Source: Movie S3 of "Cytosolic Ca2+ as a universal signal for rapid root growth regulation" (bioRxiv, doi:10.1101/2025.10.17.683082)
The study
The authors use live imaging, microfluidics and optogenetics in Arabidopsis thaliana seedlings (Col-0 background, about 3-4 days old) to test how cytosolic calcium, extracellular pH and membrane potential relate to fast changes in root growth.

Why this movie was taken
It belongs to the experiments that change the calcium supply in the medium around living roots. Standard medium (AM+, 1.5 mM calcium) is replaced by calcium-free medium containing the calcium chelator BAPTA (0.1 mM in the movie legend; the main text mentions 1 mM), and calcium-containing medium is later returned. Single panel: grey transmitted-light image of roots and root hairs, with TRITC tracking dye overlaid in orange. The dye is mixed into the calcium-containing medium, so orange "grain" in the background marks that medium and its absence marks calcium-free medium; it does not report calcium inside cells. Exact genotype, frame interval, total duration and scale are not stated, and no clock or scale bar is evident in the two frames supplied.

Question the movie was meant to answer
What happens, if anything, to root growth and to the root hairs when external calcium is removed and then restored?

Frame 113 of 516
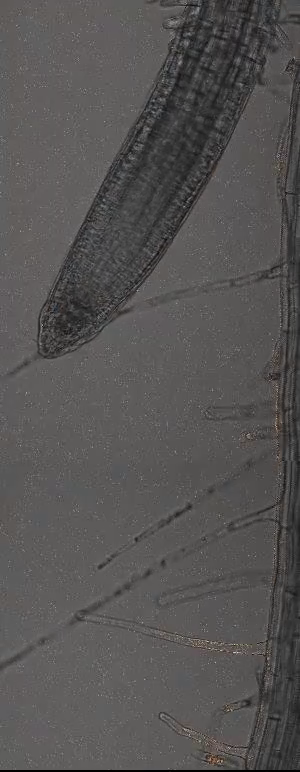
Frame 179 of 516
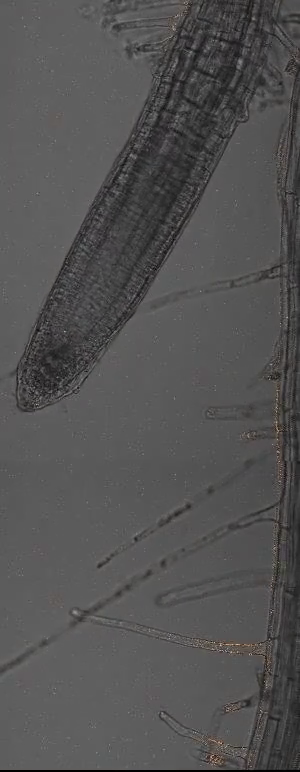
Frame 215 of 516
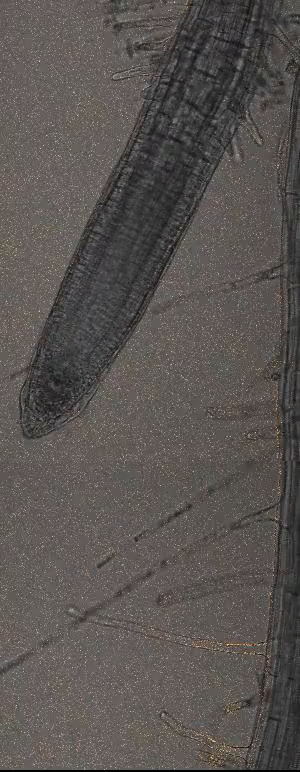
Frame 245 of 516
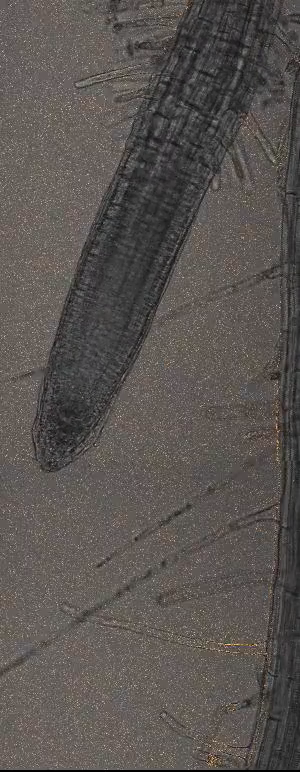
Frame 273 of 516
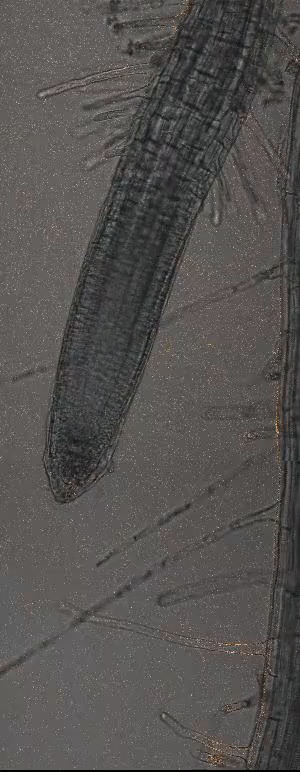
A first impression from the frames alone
Growing hairs fail in near-synchronous cohorts after a long lag in each of three calcium withdrawals. Seen: hairs lengthen with closed ends after the dye clears, then lose their ends and gain clouds of material at about 160-161, 308-309 and 472-485. Each cohort includes hairs that did not exist at the previous failure. The spread within the first two cohorts is a few frames, while the lag is tens of frames. Known: hair apices have thin new wall, and calcium crosslinks pectin. Inference: a sharp threshold, such as loss of a critical number of pectin crosslinks or loss of calcium-gated control of secretion, is more likely than gradual weakening. A rupture that spreads from hair to hair through released contents is also possible.

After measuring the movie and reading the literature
Calcium-starved root hairs burst almost all at once
In three of three washes with calcium-free medium on one living root, growing hairs kept lengthening for tens of frames and then most of those in view (about 21 of 29 checked clearly) burst within three or four frames, though a few in the last round did not.

What cannot be tested comes first. This is one root, with no calcium-to-calcium exchange control, no pH record and no stated frame interval; the other two movies show neither calcium withdrawal nor growing hairs. The timing below is seen; its cause is not tested.

Root hairs lengthen only at their tips, where the wall is new and thin. Movie S3 follows a root through three rounds of calcium removal, and its legend already says that hairs burst. The question was timing.

After the dye marking calcium medium had fallen by half (frames 104-109, 270-279 and 417), closed hairs went on lengthening. Then most lost their tips and released clouds of contents at 160-162, 307-309 and 471-474. Of 29 hairs checked, about 21 are clear, several are weak or unclear, and two in the third round are against: one lasted to 485, and one kept a closed outline to the end although its contents drew back. No frame is repeated, the stage did not jump and focus did not step. Old debris did not shift, which argues against a flow pulse.

Hairs of different length failed together, and later cohorts included hairs that appeared after the previous failure. Two young bulges survived in dye-free medium. Seven of ten tracked hairs slowed before failing, which does not favour the paper's suggestion of overextension; but both tracked hairs of the first cohort sped up somewhat.

I infer a shared failure point rather than separate slow weakening. By the recipe, BAPTA at 0.1 mM can bind the remaining calcium only below about 6% old medium, so free calcium should fall abruptly. Dye timing fits this in rounds one and two. In round three dye cleared some 50 frames too early, so wash-out alone fails. Spread by released contents remains possible, as single early hairs precede rounds two and three, and round three fails left before right. An unseen medium event is open too, since a related experiment in Fig. 2F also switched pH. The first reader's pectin and secretion mechanisms cannot be tested here.

The paper reports rupture but, in the passages and in Fig. 2, not lag or synchrony. The nearest other paper opened, a review, describes bursting after acidification. Eight searches found no report of synchronous bursting after calcium removal. This merits a dedicated experiment, not a mechanistic claim.

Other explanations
1. An unseen medium or flow event (about 23%). For: flow is actively controlled, and the related Fig. 2F run also switched pH, which TRITC would not report. Against: no movement of debris, old hairs or background at the events; no documented switch for this movie. Root-speed swings of about 20 frames are real motion but not distinguishable from AR(1) drift (p=0.38); three events cannot settle a phase test.
2. Spread from hair to hair by released contents (about 20%). For: single early hairs at 307 and 471; cohort 3 fails left 471-473, then right 473-474. Against: cohort 2 fails on both flanks at 308; one hair survives 11 frames and another to the end beside burst neighbours. Frame rate too low to order failures.
3. Overextension through faster growth, the paper's 'brake' reading (about 9%). For: both cohort 1 hairs sped up somewhat and root speed peaks at about 155 and 472. Against: 7 of 10 hairs slowed, and root speed is not at a peak at 308.
4. Independent gradual weakening (about 2%). Against: spread of 3-4 frames against a lag of 29-57; the two late or surviving hairs in cohort 3 are mildly for it.
5. Focus, stage or splice artefact (about 1%). Against; open ends and clouds persist.

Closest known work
Nearest: source preprint 10.1101/2025.10.17.683082 (opened): same movie, reports bursting on calcium removal. Left as new: the lag, the near-synchrony and its repeat in three withdrawals.
PMC9363702 (opened, passages on bursting), review: growing hairs tend to burst at the tip when medium pH is lowered to 4.5 (citing Monshausen 2007, not opened). Same: tip bursting after a medium change. Differs: acid, not calcium; no synchrony in the passages read.
PMC4112626 (abstract only): rice xyloglucan mutant hairs form bubble-like extrusions in acid.
PMC12759080 (abstract only): LRX1-RALF-FER wall integrity and defective root hairs.
PMC11733299 (abstract only): CNGC5/6/9 calcium influx needed for hair growth; short or branched hairs.
Eight searches showed no report of synchronous root hair bursting after calcium removal; they cover open titles and abstracts only.

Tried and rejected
First tip track started beside the root; discarded, a check replaces it. Fixed dye threshold with constant delay: rejected, lags differ. Dye front predicting left-right order: no clear relation. Burst-linked slowing of root growth: a drop near 160, weak near 308, not clear at 472, similar swings elsewhere. Hidden periodic switch: not significant. Flow pulse: no debris displacement. Automatic patch scores taken alone: rejected after images showed neighbours' clouds scoring for two cohort 3 hairs.

